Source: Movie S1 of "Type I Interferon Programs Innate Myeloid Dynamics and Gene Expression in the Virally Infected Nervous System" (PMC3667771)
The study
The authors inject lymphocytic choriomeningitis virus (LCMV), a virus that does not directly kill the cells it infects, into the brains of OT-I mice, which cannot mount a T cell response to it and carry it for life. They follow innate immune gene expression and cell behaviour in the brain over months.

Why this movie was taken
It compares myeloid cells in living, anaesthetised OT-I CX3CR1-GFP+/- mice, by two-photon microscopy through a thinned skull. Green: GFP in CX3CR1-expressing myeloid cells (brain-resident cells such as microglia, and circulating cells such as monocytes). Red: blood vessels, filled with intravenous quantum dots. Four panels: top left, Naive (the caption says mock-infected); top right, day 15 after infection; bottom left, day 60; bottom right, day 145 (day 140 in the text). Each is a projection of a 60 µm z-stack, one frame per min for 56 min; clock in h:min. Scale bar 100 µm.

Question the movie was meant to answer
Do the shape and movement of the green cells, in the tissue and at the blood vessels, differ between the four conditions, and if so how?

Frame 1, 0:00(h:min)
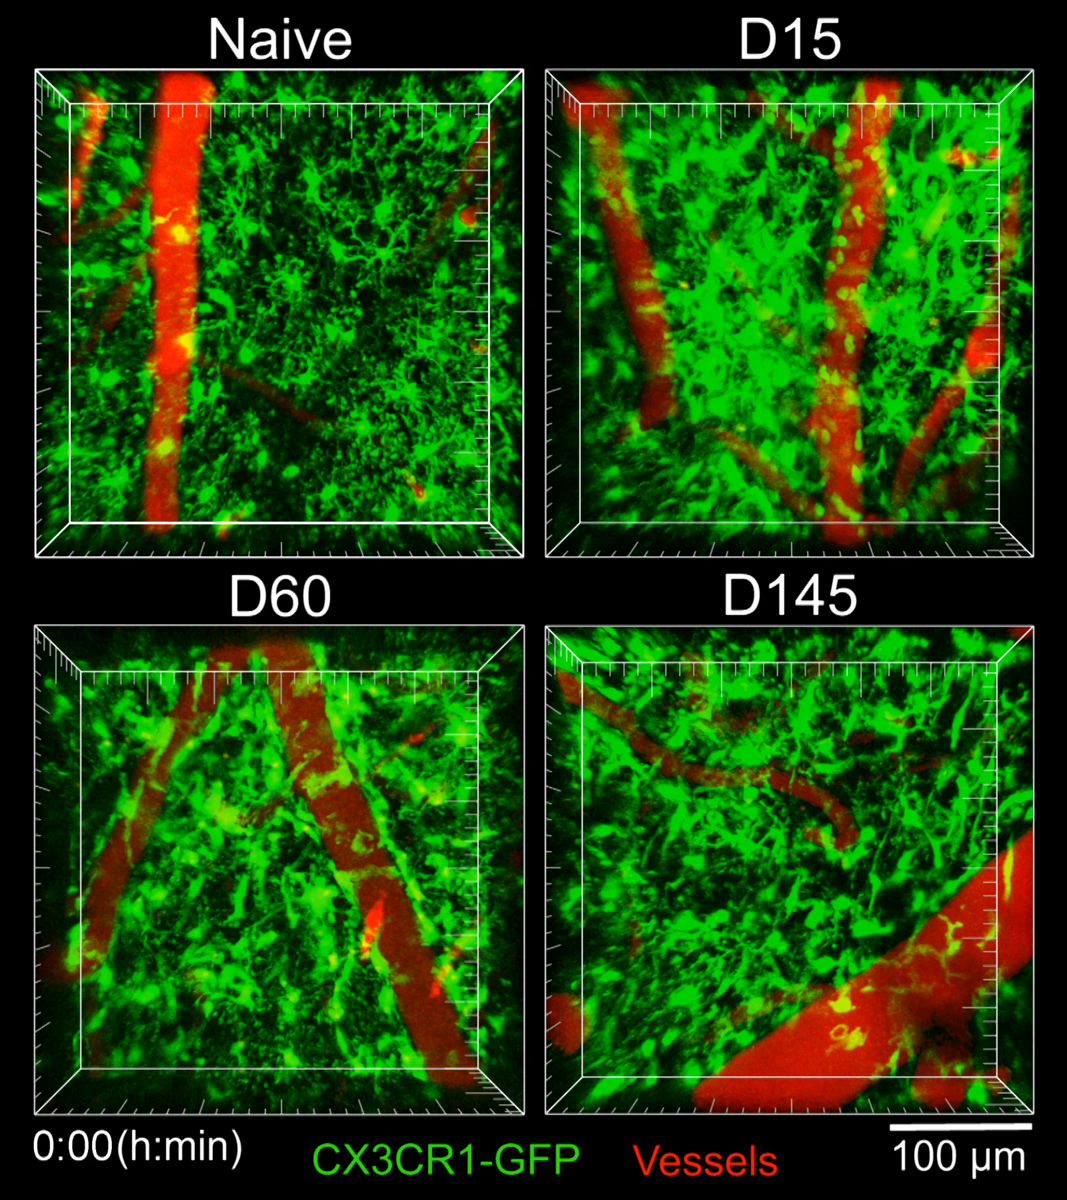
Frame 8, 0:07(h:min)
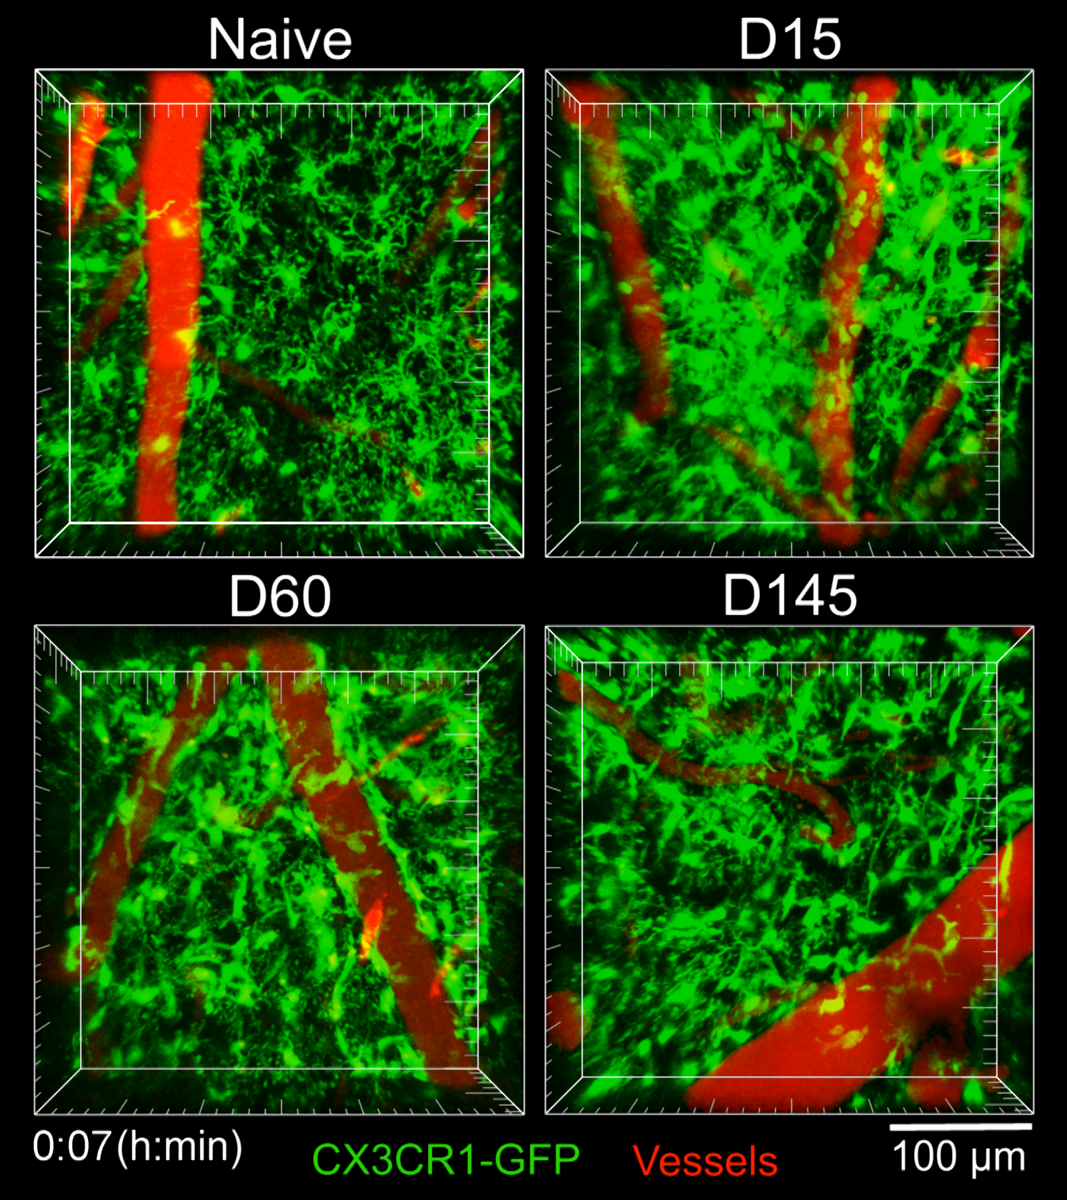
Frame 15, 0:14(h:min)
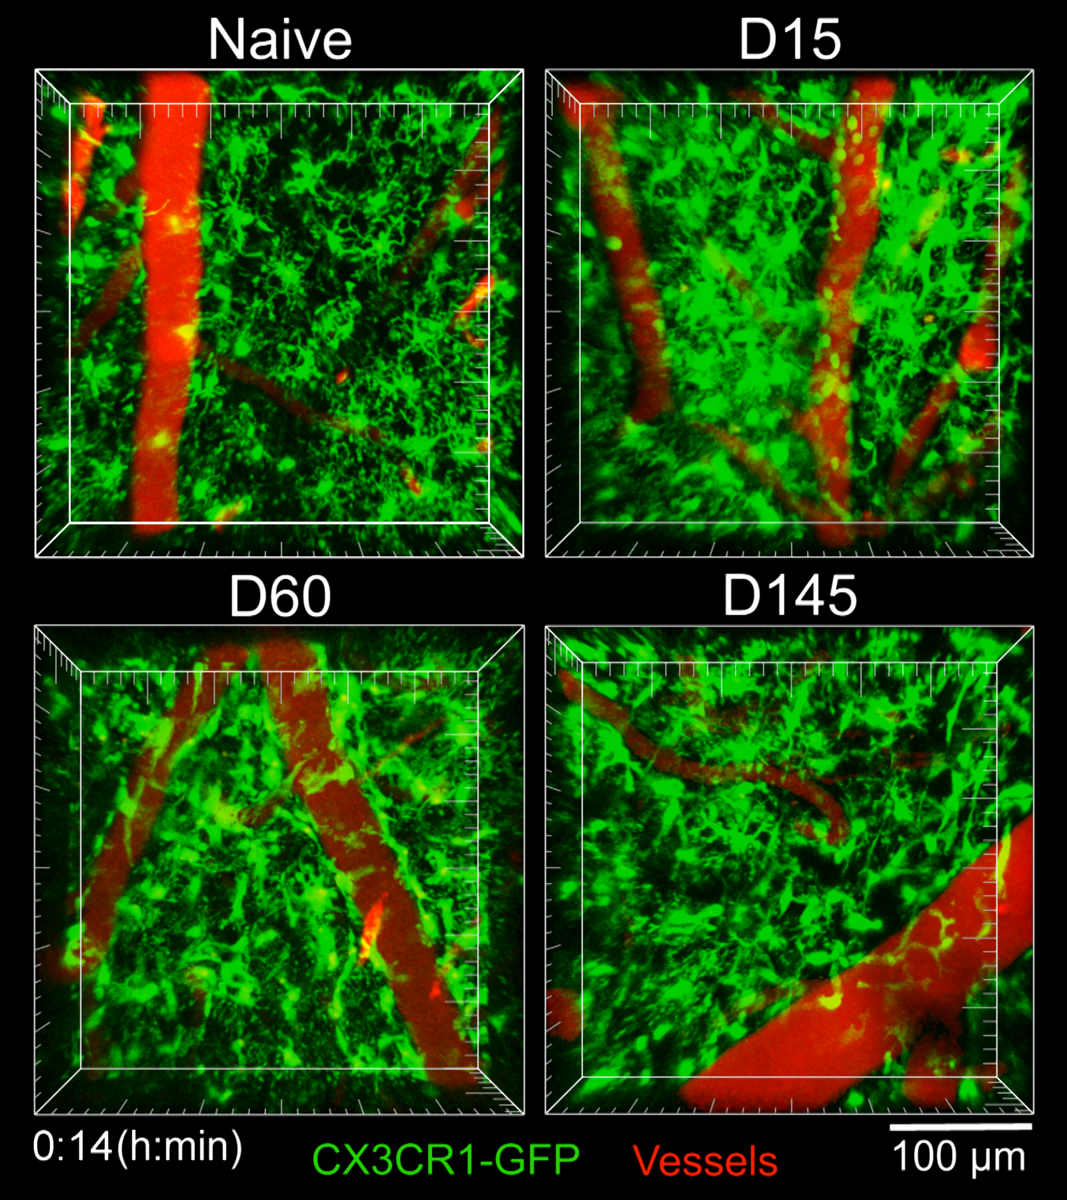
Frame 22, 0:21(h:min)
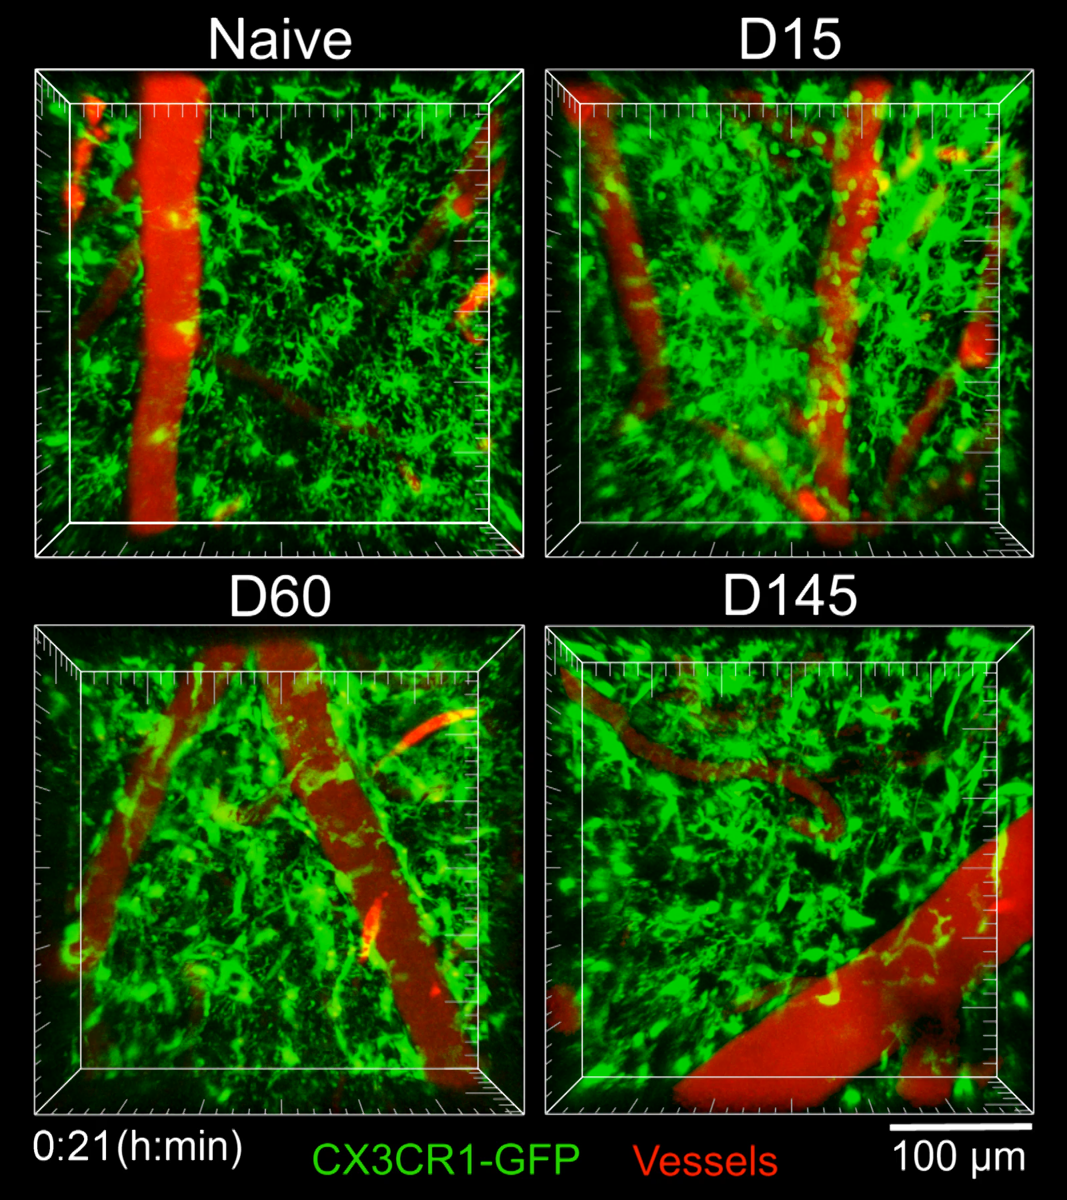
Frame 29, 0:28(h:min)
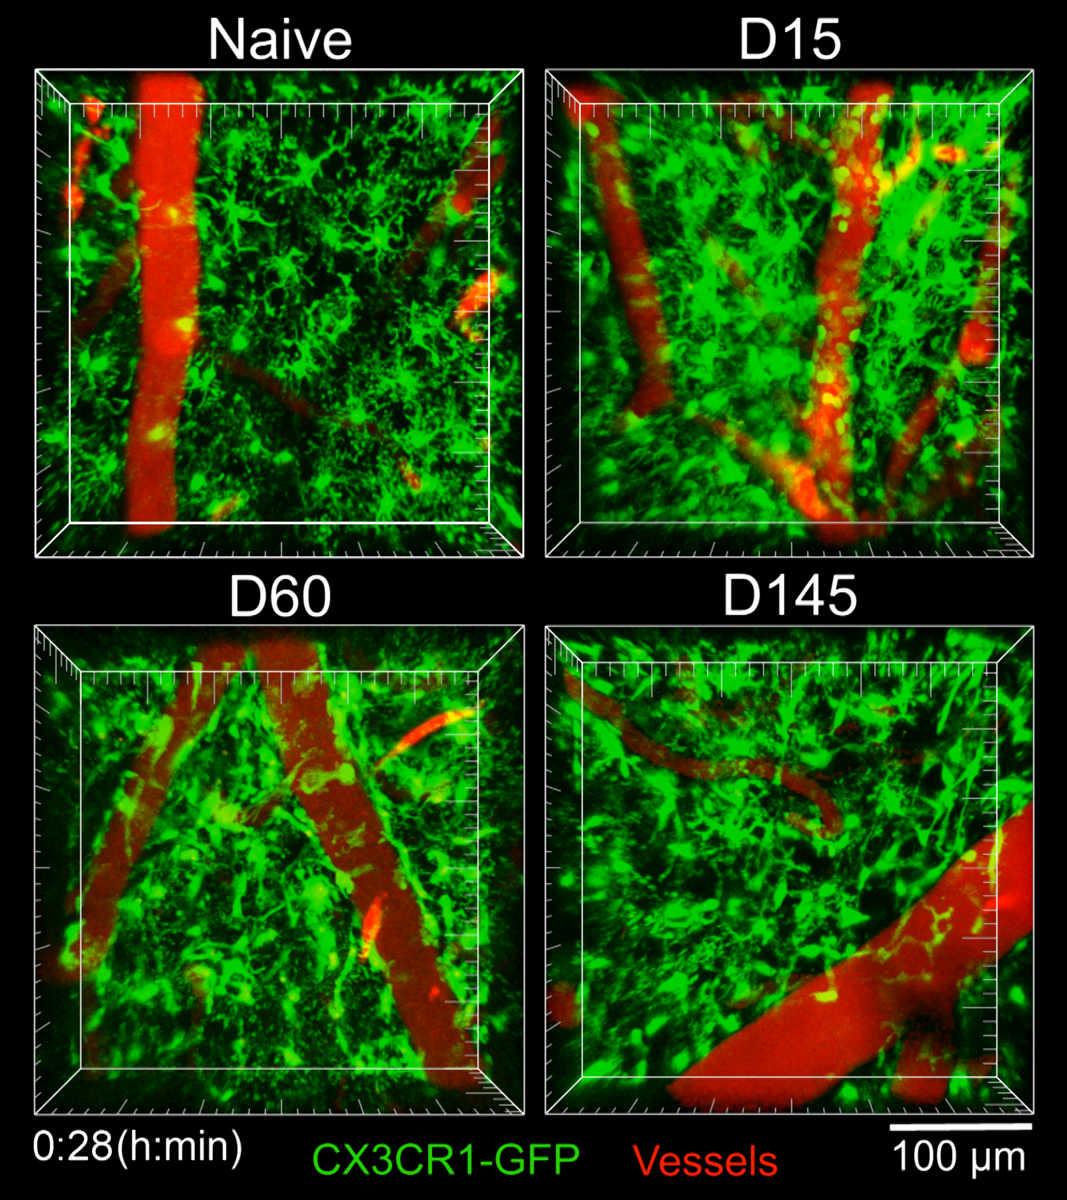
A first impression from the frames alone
A ring-shaped CX3CR1-GFP+ cell changes outline, then vanishes from the vessel within about a quarter hour. Seen: a GFP+ cell on the large vessel encloses a clear round hole, with a lobe beside it. The ring is sharp at 0:00 to 0:04, changes outline to about 0:08, is blurred at 0:09, faint at 0:11 to 0:12 and absent by 0:14. The tethered cell close by stays bright. My notes missed this cell. Inference: the hole could be a large vacuole, a phagocytic or macropinocytic cup, or a curled flat cell, and the loss could be detachment, movement around the wall, or focal drift. A resident macrophage would be expected to stay, so rapid loss raises the possibility of a transient adherent cell of unusual shape.

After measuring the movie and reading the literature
Cell's ring closes; its vanishing is probably drift
One immune cell on a brain blood vessel carried a ring that narrowed and filled in within about seven minutes, probably a real shape change, but the cell's later disappearance is best explained by the imaged volume sliding off the top of the vessel.

The tests that would settle this, raw z-planes, a tracer or cargo label, and cell markers, cannot be run on the projected movie. Everything concerns one ring on one cell.

The ring is there. A lobed GFP+ cell on the face of the day-145 vessel carries a closed annulus with a dark centre about 6 um across. The hole holds at 52-55 square pixels until 0:03, shrinks to 43, 33 and 19.5, and is filled at 0:07. The crest moves inward and the centre rises from about 40 to 104 grey levels. The body persists, puts out a process, and dims by about 0:21.

The closing is probably a real shape change (about 65%). In a maximal projection, losing upper planes cannot add signal to a dark hole, yet signal appeared for every shift up to 5 px. The tethered cell (22 of 22 pairs), the fading body (3 of 3) and one S3 cell (8 of 8) gave none. Two results count against this. If 6-7 px shifts are allowed, the new signal largely or wholly goes. And a second S3 cell used as a control scored in 5 of 8 pairs, probably because it was changing outline. The test shows change of shape, not a mechanism. A cup, a ruffle, a collapsing loop and a swallowed unlabelled cell all remain open; the paper's own Fig. 4B shows a static round gap beside a day-140 microglia.

The disappearance is better explained by axial drift (about 80%) than by departure. The four vessel-face cells I measured in day-145 movies all faded in place, two in S1 and two in S3. The on-axis body went about 37 min before the off-axis tethered cell, which the first reader had taken as stable. Against this, the ring went before the body although it sits no higher, and both cells shift a few pixels or more relative to the vessel outline. S4 showed no such fading by eye.

The paper's passages, Figs 4 and 7, Figs S1 and S2 and Movies S2 to S4 do not report the event. Cups that form and retract in minutes are known for CX3CR1-GFP microglia in slices, and sealing ring ruffles in cultured macrophages. Only the setting is new.

One practical inference: GFP+ cells were counted at 0, 30 and 60 min, and in these two day-145 movies vessel-face cells left the volume within that time. Whether those movies entered the counts is unknown.

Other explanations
Transient adherent cell that detached: about 7%. The body dims over about 12 min with outline kept; detachment should be abrupt.
Crawling around the wall: about 8%. Travel along the vessel is under 2 px over f1-20, but there is a 5 px sideways shift relative to the axis.
Whole event, ring closure included, is drift through a cone or cup: about 25%. A maximum projection should show the floor from the start, and the hole was dark; survives if rendering is not a pure maximum projection or shifts of 6-7 px occurred.
Large vacuole: would have to shrink and fill in about 4 min; possible, not favoured.
Collapsing process loop or overlapping processes at two depths: cannot be excluded without z-planes. Fig. 4B D140 shows a small round gap beside the arrowed parenchymal microglia, a static look-alike, so ring outlines need not mean cups.
Engulfment of an unlabelled cell: size fits (about 6 um), cargo invisible; the red projection hides hole content.
Luminal or abluminal position, and macrophage or monocyte: cannot tell.

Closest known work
Nearest: PMC7250868 (opened by passages): two-photon CX3CR1-GFP microglia in spinal cord slices form and retract phagocytic cups, one example over about 4 min. Same: reporter, time scale, cup-like outline. Differs: parenchymal, ex vivo, nerve injury, cups retract.
PMC8355319 (opened by passages): cultured macrophage ruffles close into macropinosomes; purse-string closure of circular ruffles named as one mode. Same: narrowing, sealing ring. Differs: culture, membrane probe, no vessel.
PMC13171100 (opened by passages): intravital calcium imaging of meningeal macrophages; no ring or cup in the passages read.
PMC7948798, PMC5481797, PMC9630563: search abstracts only.
Left as new: only the setting, one closing ring on a vessel-face cell in a living, persistently infected brain. Not found in 8 searches, a limited look.

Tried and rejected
Blurring frame 7 to mimic frame 8: poor fit, not decisive alone.
Registration by surrounding tissue: tissue moved 2-3 px relative to the cell by f7, so free shifts were used, then shift limits of 1-7 px compared: the result depends on the limit.
S3 right cell as a no-change control: rejected as a clean control because it scores in 5 of 8 pairs.
Automated search for other holes: mostly gaps between processes; close-ups gave no second closing ring, weak evidence of absence.
Red-channel tracer shadow: uninformative, lumen dominates.
My first draft counted eight fading-only controls; there were seven.

